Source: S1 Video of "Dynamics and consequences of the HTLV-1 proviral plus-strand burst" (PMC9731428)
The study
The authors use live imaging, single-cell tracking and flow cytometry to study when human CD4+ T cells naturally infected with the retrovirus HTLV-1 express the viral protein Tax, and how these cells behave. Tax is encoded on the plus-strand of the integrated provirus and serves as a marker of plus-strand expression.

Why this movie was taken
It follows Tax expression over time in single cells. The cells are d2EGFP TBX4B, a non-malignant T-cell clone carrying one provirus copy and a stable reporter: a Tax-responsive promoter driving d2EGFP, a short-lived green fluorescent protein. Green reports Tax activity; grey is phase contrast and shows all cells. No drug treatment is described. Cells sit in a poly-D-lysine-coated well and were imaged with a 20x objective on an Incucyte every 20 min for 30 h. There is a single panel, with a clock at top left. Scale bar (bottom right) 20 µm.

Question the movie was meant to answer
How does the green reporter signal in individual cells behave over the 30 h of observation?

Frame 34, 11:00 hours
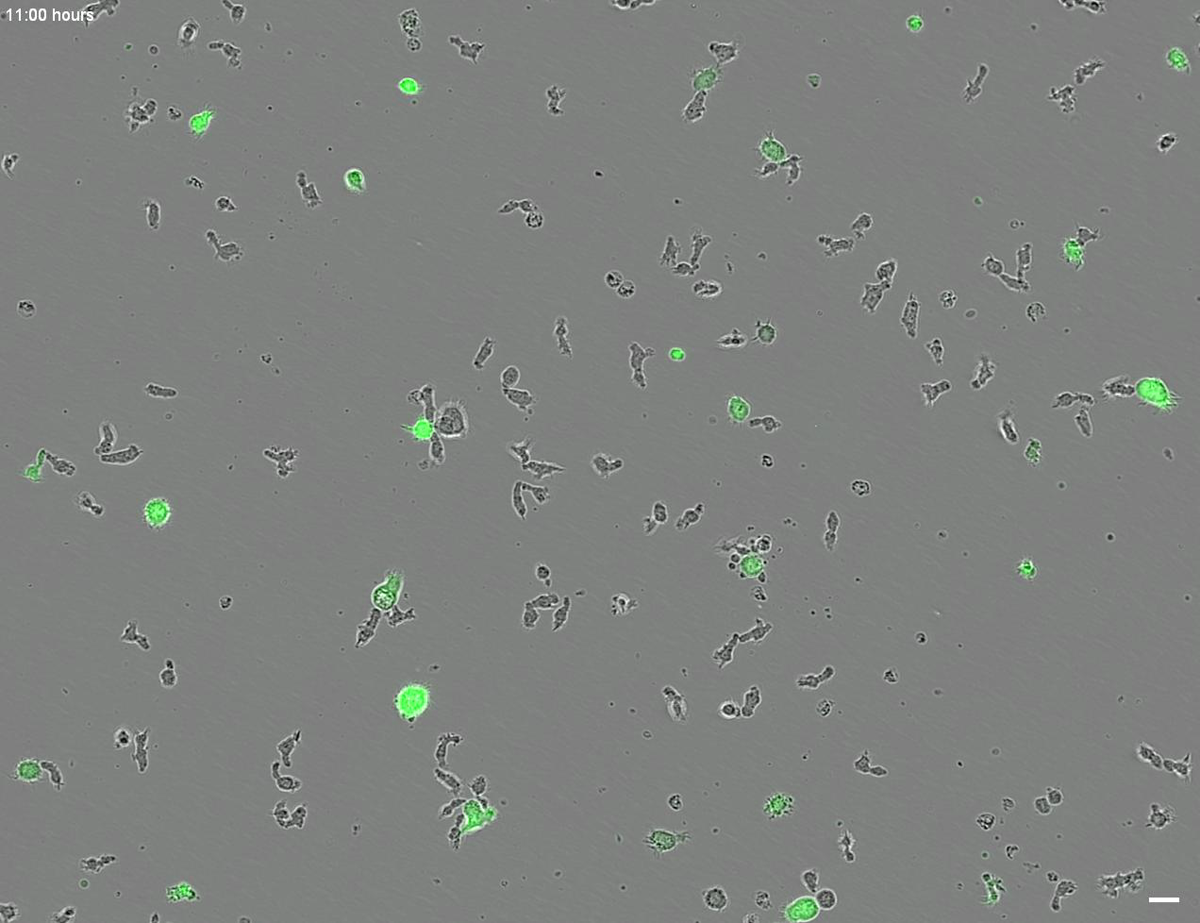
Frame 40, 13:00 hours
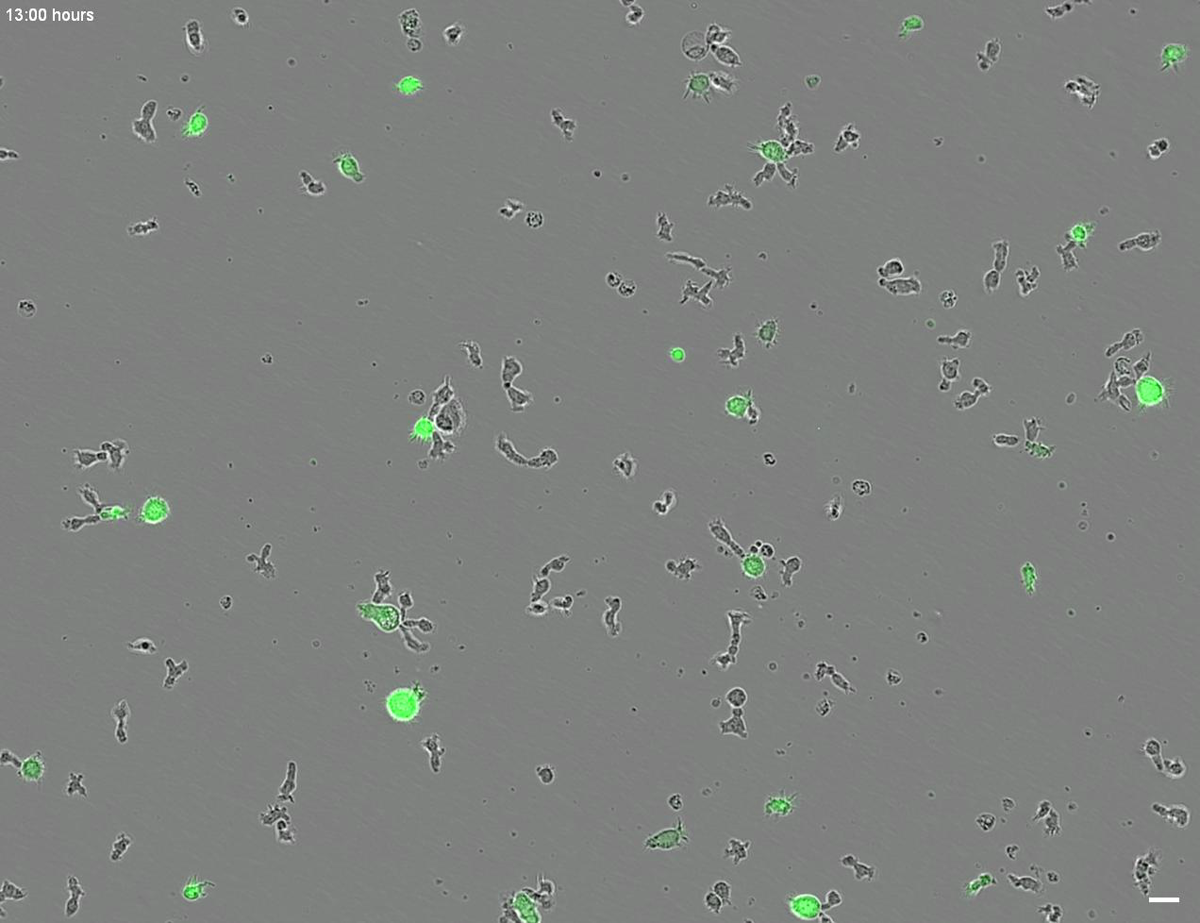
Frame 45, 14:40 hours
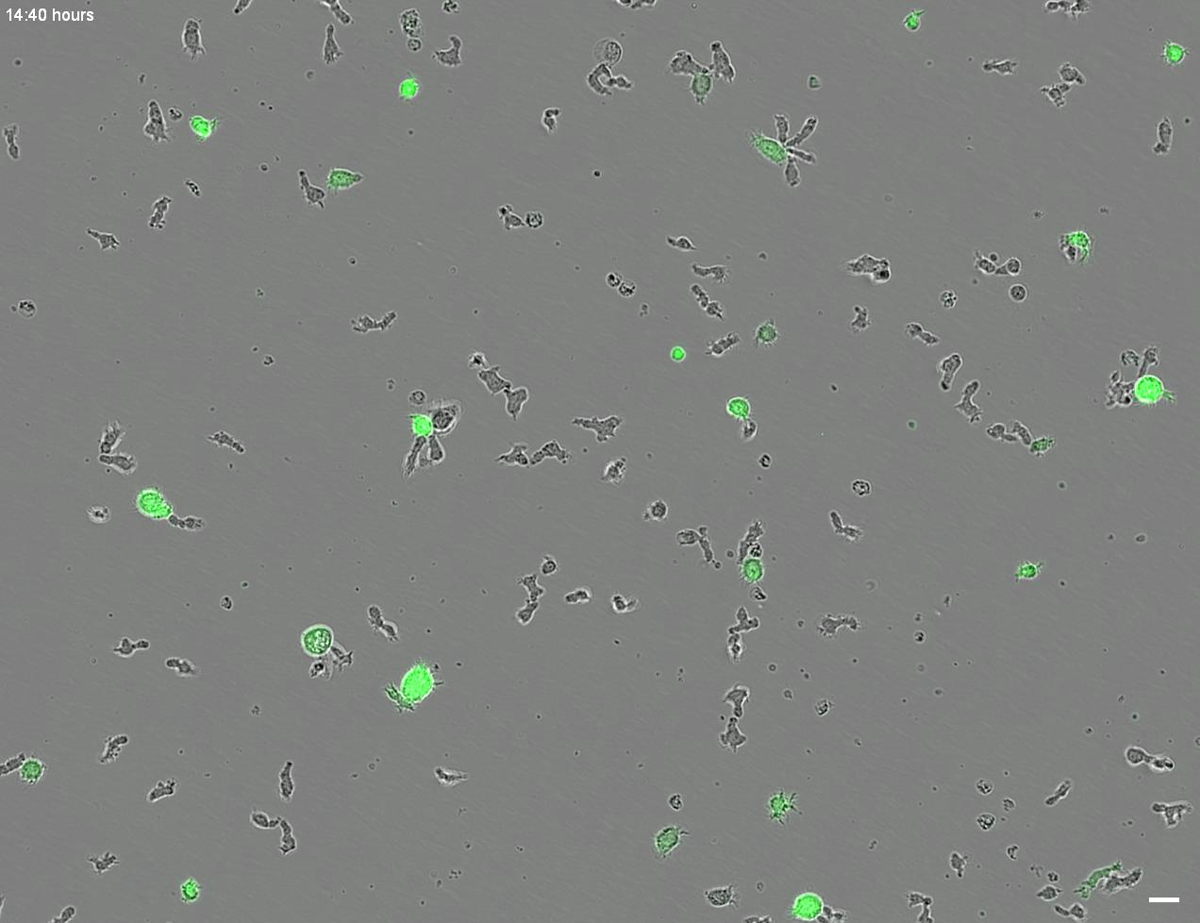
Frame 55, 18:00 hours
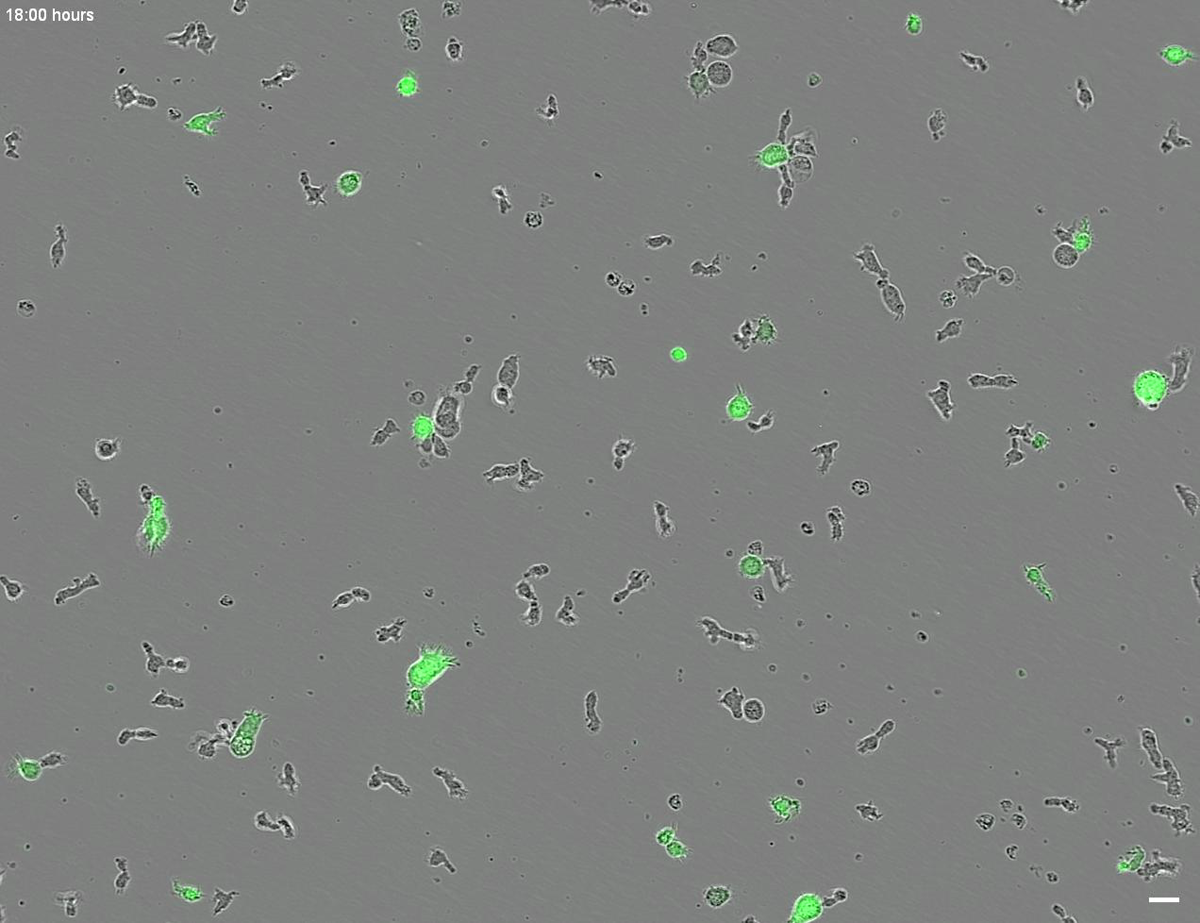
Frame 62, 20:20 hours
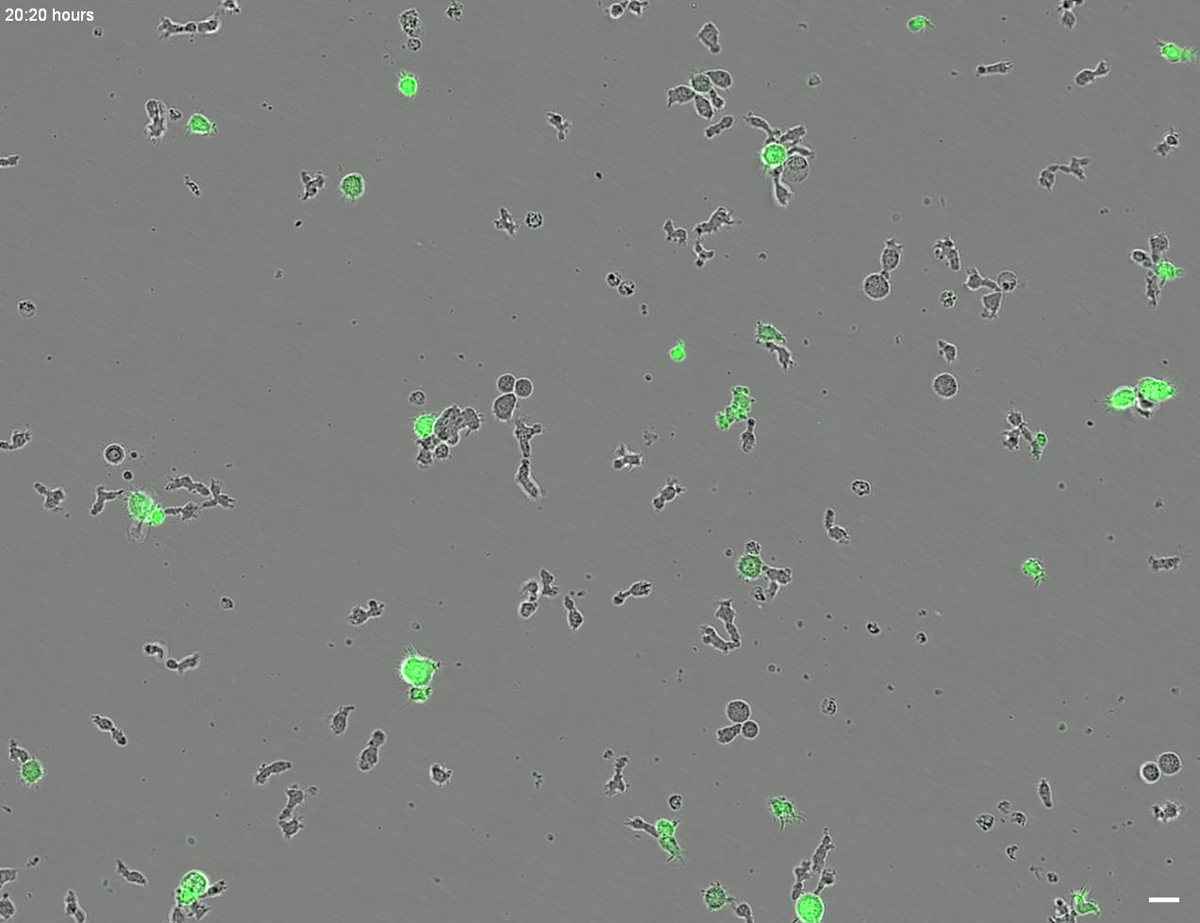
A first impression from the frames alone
Nearly extinguished bursts recover and the same cells then divide. The elongated cell falls to about 7% of its start at 20:20, recovers and divides by 24:00. The central cell falls to about a tenth at 10:00, recovers and divides by 27:20. So very low reporter does not mean that a burst has ended, and recovery precedes division in both. Residual Tax may restart its own positive feedback, or approach to mitosis may favour reactivation. The delays from minimum to division differ greatly (under 4 h against about 17 h), which argues against a fixed cell-cycle trigger.

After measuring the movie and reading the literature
Virus reporter nearly fades, then returns, in three cells
In 3 of 25 tracked HTLV-1-infected T cells, a green reporter of the viral protein Tax fell to a tenth or less and then rose strongly again; two of these cells divided after the recovery, but the third went through an apparently failed division before it, so recovery does not always come first.

What could not be tested comes first: no viral RNA, Tax, cell-cycle marker or replicate movie is available, so no cause of recovery is shown. The second movie lasts under an hour.

The observation stands. An elongated cell (C) fades to about 9% of its starting green by 18-21 hours, brightens tenfold and divides at 24:00. A spiky cell (B) fades to 10% near 10:40, brightens more than thirtyfold and has divided by 25:40, earlier than the 27:20 reported. A third cell (S) fades to background and returns to about five times its starting signal. These are 3 of 25 tracked cells. Other cells hold or brighten meanwhile, so bleaching and focus do not explain the dips.

The order of recovery and division is mixed. B and C recover first. S rounds up, becomes two bodies at 12:00 and appears to merge into one by 14:00, then turns green. That looks like a failed division before recovery, although one body could have left unseen. Cell D falls to 37%, recovers sixfold and shows no division in any frame. So recovery neither always precedes division nor requires it. An association is not excluded and the counts lean towards one: 5 of 7 dip-and-recover cells later divided, against 1 of 12 other full traces, p=0.0095. The cut-off was chosen afterwards, some divisions were checked only in sampled frames, and with dips to a tenth the comparison is 2 of 3 against 4 of 16, p=0.22. Published fixed-cell RNA work also links strong expression to S and G2/M.

The statement that a very low reporter does not end a burst is not shown. The reporter half-life is 3.39 hours, and B, D and late C fade at 3.2-4.7 hours. Faint green can be leftover protein. Converting signal to production gives a strong pause in C and D under every setting tried (at most 24% and 29% of start), 2 of 25 cells. For B and S the result depends on the settings and does not count. Several milder troughs fall at 6-9 hours, which leaves room for a handling effect.

The source paper already names cells that go negative and return as fluctuating and plots their share; Figs 2 and 3 give population data only. What remains is the depth and timing of single-cell dips and their uneven order with division. This is a modest new case of a known pattern, from one compressed display movie.

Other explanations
1. Recovery is linked to the cell cycle: about 40% for some association, about 10% for a required fixed trigger. For: of 19 full traces, 5 of 7 dip-and-recover cells later completed division (A, B, C, F, G) against 1 of 12 others (I); Fisher p=0.0095, or 0.041 after dropping four small cells H, X, Y, Z. Published RNA FISH finds plus-strand-high cells enriched in S/G2/M. Against: the 61% cut was chosen after seeing the data; for dips to 10% or less it is 2 of 3 against 4 of 16, p=0.22; divisions of some non-dip cells were checked only in sampled frames; D recovers with no division in any of 91 frames; S divides, apparently unsuccessfully, before recovery; lags from minimum to division differ.
2. Residual Tax or low continuing activity bridges the dip (first reader): about 25%. For: B and C stay faintly green; production is uncertain in B. Against: undegraded d2EGFP predicts the same faint green; S reaches background.
3. Handling transient after seeding: about 30% as a contributor. For: production troughs at 6-9.3 h in A, B, D, E, F, G, H. Against: C troughs at 12.7-17.3 h, P at 27 h, M and Q at 4.3 h, and several cells have none.
4. Growth alone: under 5%; the rises in B and C are 33x and 10x.
5. Identity error: under 5% for B and C; about 15% for S, because one of the two bodies could have left unseen rather than re-merged.
6. Bleaching, focus or display scaling creating the dips: under 5%.

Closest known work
PMC9731428 (source, opened in part) is the nearest: same cells, already names the fluctuating pattern. Left as new: depth and timing of individual dips, deep dips that stay positive, and their order relative to division.
PMC5645716 (opened, passages): fixed-cell RNA FISH in HTLV-1 clones; plus-strand-high cells 2.6% of G0/G1 and 5.6% of G2/M cells. Same cell-cycle theme; no time course of one cell.
PMC6033903 (abstract opening only): spontaneous HIV-1 promoter reactivation linked to the cell cycle; different virus.
PMC6886867 (abstract opening only): HTLV-1 reactivation kinetics by FISH in fixed ex vivo cells.
Mahgoub et al. (reference 10, not opened): Tax bursts of about 19 h in MT-1, known here only through the source text.

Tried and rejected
Took cell A as the elongated cell: it falls only to 61%. Used a shrinking threshold mask for B: replaced by a fixed aperture. My first report called S a recoverer that did not divide: withdrawn, since frame-by-frame viewing shows apparent division at frames 37-42 and re-merging at 43. My first report put D's production at no more than 19%: with other smoothing it is up to 29%. My claim that division is incidental: withdrawn in view of 5 of 7 against 1 of 12. Fixed recovery-to-division lag: rejected. Field-wide synchrony: not general. Track jumps in J, R, W and losses of K, M, V, U treated as merging or lost tracks.

